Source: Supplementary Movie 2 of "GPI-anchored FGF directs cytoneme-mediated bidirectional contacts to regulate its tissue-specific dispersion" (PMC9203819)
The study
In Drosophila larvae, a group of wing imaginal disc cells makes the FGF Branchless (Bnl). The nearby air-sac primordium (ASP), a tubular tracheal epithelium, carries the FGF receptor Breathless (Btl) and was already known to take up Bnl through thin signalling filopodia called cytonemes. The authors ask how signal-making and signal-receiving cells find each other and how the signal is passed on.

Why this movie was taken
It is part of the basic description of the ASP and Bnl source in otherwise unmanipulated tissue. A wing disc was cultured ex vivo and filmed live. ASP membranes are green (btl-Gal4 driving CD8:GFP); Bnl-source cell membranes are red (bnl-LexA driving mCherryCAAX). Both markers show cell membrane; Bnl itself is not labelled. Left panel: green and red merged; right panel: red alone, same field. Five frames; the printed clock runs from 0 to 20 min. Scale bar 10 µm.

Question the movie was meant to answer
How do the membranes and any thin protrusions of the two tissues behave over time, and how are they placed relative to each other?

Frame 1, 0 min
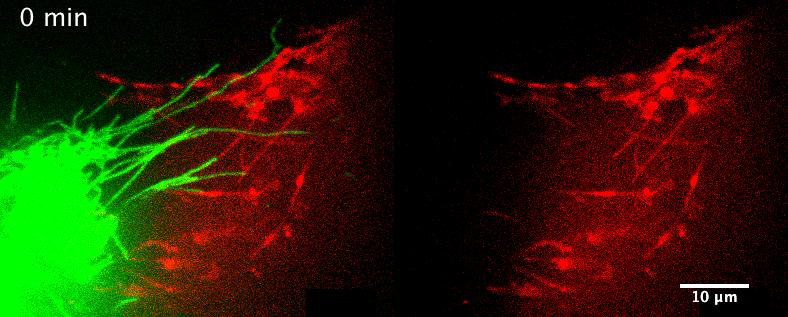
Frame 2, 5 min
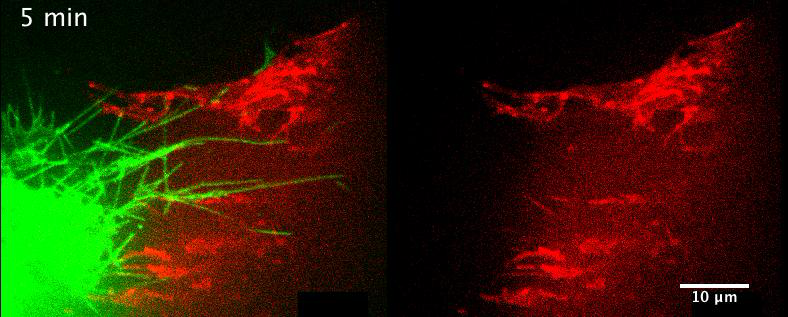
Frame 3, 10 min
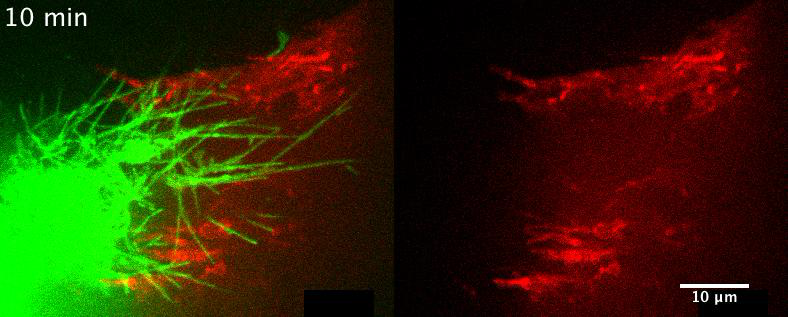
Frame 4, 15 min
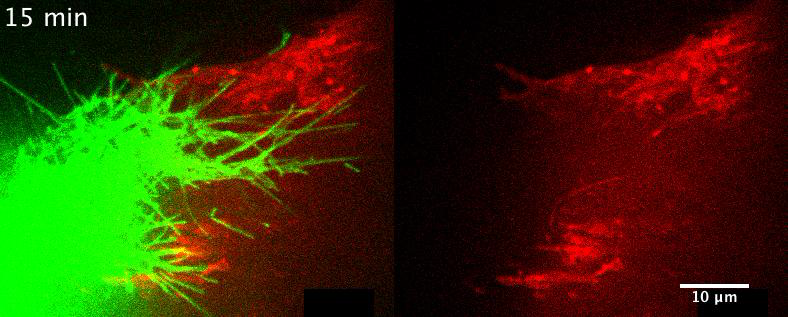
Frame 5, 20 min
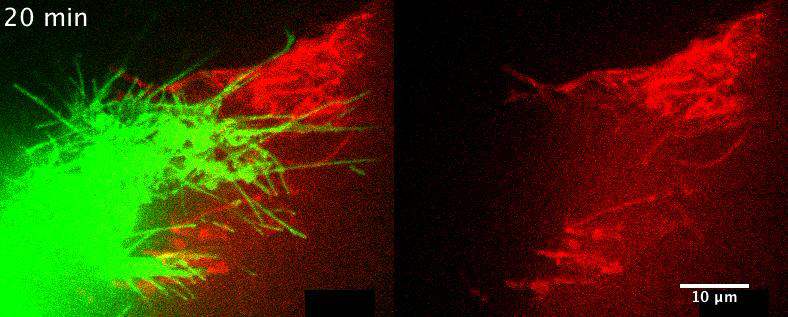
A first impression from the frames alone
Bnl-source cells extend their own thin processes, which meet ASP cytonemes end to end and are gone five minutes later. Seen: at 0 min two slanting source processes (about 8 and 12 µm) end within about 0.5 µm of ASP cytoneme tips, and a third overlaps another branch of the same bundle. At 5 min the two slanting processes are absent, the third lies beside the ASP bundle, and that bundle ends much farther out. Established: the background credits only the ASP with reaching out for Bnl. Inference: the sender also searches, and meetings may be brief, with the partners then sliding past each other or withdrawing. Focus change could produce the same loss.

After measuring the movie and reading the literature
Signal-sending cells' thin processes briefly meet receiver cytonemes
In one cultured fly wing disc, two thin processes from the growth-factor-making cells lie against receiver processes and five minutes later one is undetectable and the other is a stub; the source paper shows this same frame and reports such brief meetings.

What this movie cannot test comes first: it has no depth and no contact reporter, so touching and signal transfer are not shown by it. It is one disc, and the claim rests on two processes in two frames.

The air-sac primordium was known to reach for its FGF with cytonemes. The first reader noticed that FGF-making cells reach back and that the meetings are over five minutes later.

The processes are real. At 0 min two thin red-only processes slant from the upper source. The first, 7.7 µm long, ends 0.65 µm from an ASP tip and in line with it. The second passes within 0.14 µm of an ASP tip but runs about 2 µm beyond it, so there the ASP tip lies on a shaft. Thus 1 of 2 is end to end. Three of four chosen ASP tips lie within 0.6 µm of red membrane, as do only 0.7% of shifted positions; endpoint-to-endpoint pairing, however, was 0 of 4 within that distance. The tips were picked by eye.

At 5 min the first process is undetectable, while the second is a 4.5 µm stub beside the same hole in the source. Artificial lines of contrast 20 or more placed where its outer part had been were recovered; contrast 10 was borderline. So 1 of 2 is undetectable and 1 of 2 shortened. The surviving stub favours retraction. Against it, mid-field detail falls through frame 3, and at 20 min a red process again lies near the second one's place: it may have grown back, or focus may have returned.

Three of three other movies show source processes, but none can test brief meetings in normal tissue.

The paper reports the finding outright: both sets of cytonemes transiently contact at tips, bases or shafts. Figure 1i is this movie's first frame with arrowheads on the same two meetings. Source lifetime is 7.73±4.67 min (N=11). Supplementary Fig. 1g plots one source cytoneme going from about 8 µm to zero and another from about 13 to 6 to zero, while partners of the same colour lengthen over the first 5 min; that these are the two measured here is my inference. Figures 2 and 3 show that each tissue's cytonemes depend on or scale with the other's. Hedgehog-sending and -receiving cytonemes were shown earlier to contact each other.

The observation is partly right and the interpretation is largely the paper's own conclusion; "searching" and "sliding past" remain untested. Almost nothing new is left.

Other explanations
1) Focus or z-slice change hides the processes (about 18%). For: mid-field fine detail 15.4, 11.1, 4.5 over frames 1-3; upper source changes shape; a process reappears near P2's place in frame 5. Against: P3, the upper source and its hole and the P2 stub are still visible in frame 2, and the paper's traces show retraction.
2) Chance overlap at different depths as the explanation of the meetings (about 15%; can hold together with real retraction). For: an ASP cytoneme also crosses both red processes without stopping; endpoint pairing 0 of 4. Against: shift control 0.7%; the paper's z-view in Fig. 1k'' and contacts in other discs.
3) Bleed-through or bleaching (under 3%). Against: P1 and P2 have no green counterpart, and mean red rises overall, 39 to 58.

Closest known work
PMC9203819 (source paper, opened in passages): nearest; same frame, same observation, same conclusion. Left over here: only a shifted-position check and the detail that the second pair is tip-to-shaft, a contact type the text already names.
PMC5565369 (opened in passages): Hedgehog-sending and -receiving cytonemes both extend, with similar dynamics, and contact along their lengths, shown with GRASP; other signal and tissue. It also says Dpp-receiving ASP cytonemes touch source cell bodies by their tips.
PMC6224196 (not opened; abstract opening only): ASP cytonemes contact the Bnl source.

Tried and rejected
Panel misregistration: offset zero. Bleaching: red mean rises overall. Strict tip-to-tip enrichment: came out against, 0 of 4 endpoints within 0.6 µm. P2 wholly absent at 5 min: rejected, stub remains. First implant test covered P1 only and its mirrored-line null was lenient; rerun for P2 with a same-slant null, where the faintest implant (contrast 10) is borderline. The wide P2 search scored above its null in frames 2-5; followed up in a check: stub in frame 2, weak and below the stricter null in frame 3, coincident with green in frame 4, a real red process in frame 5. Drift correction is approximate because the upper source changes shape.

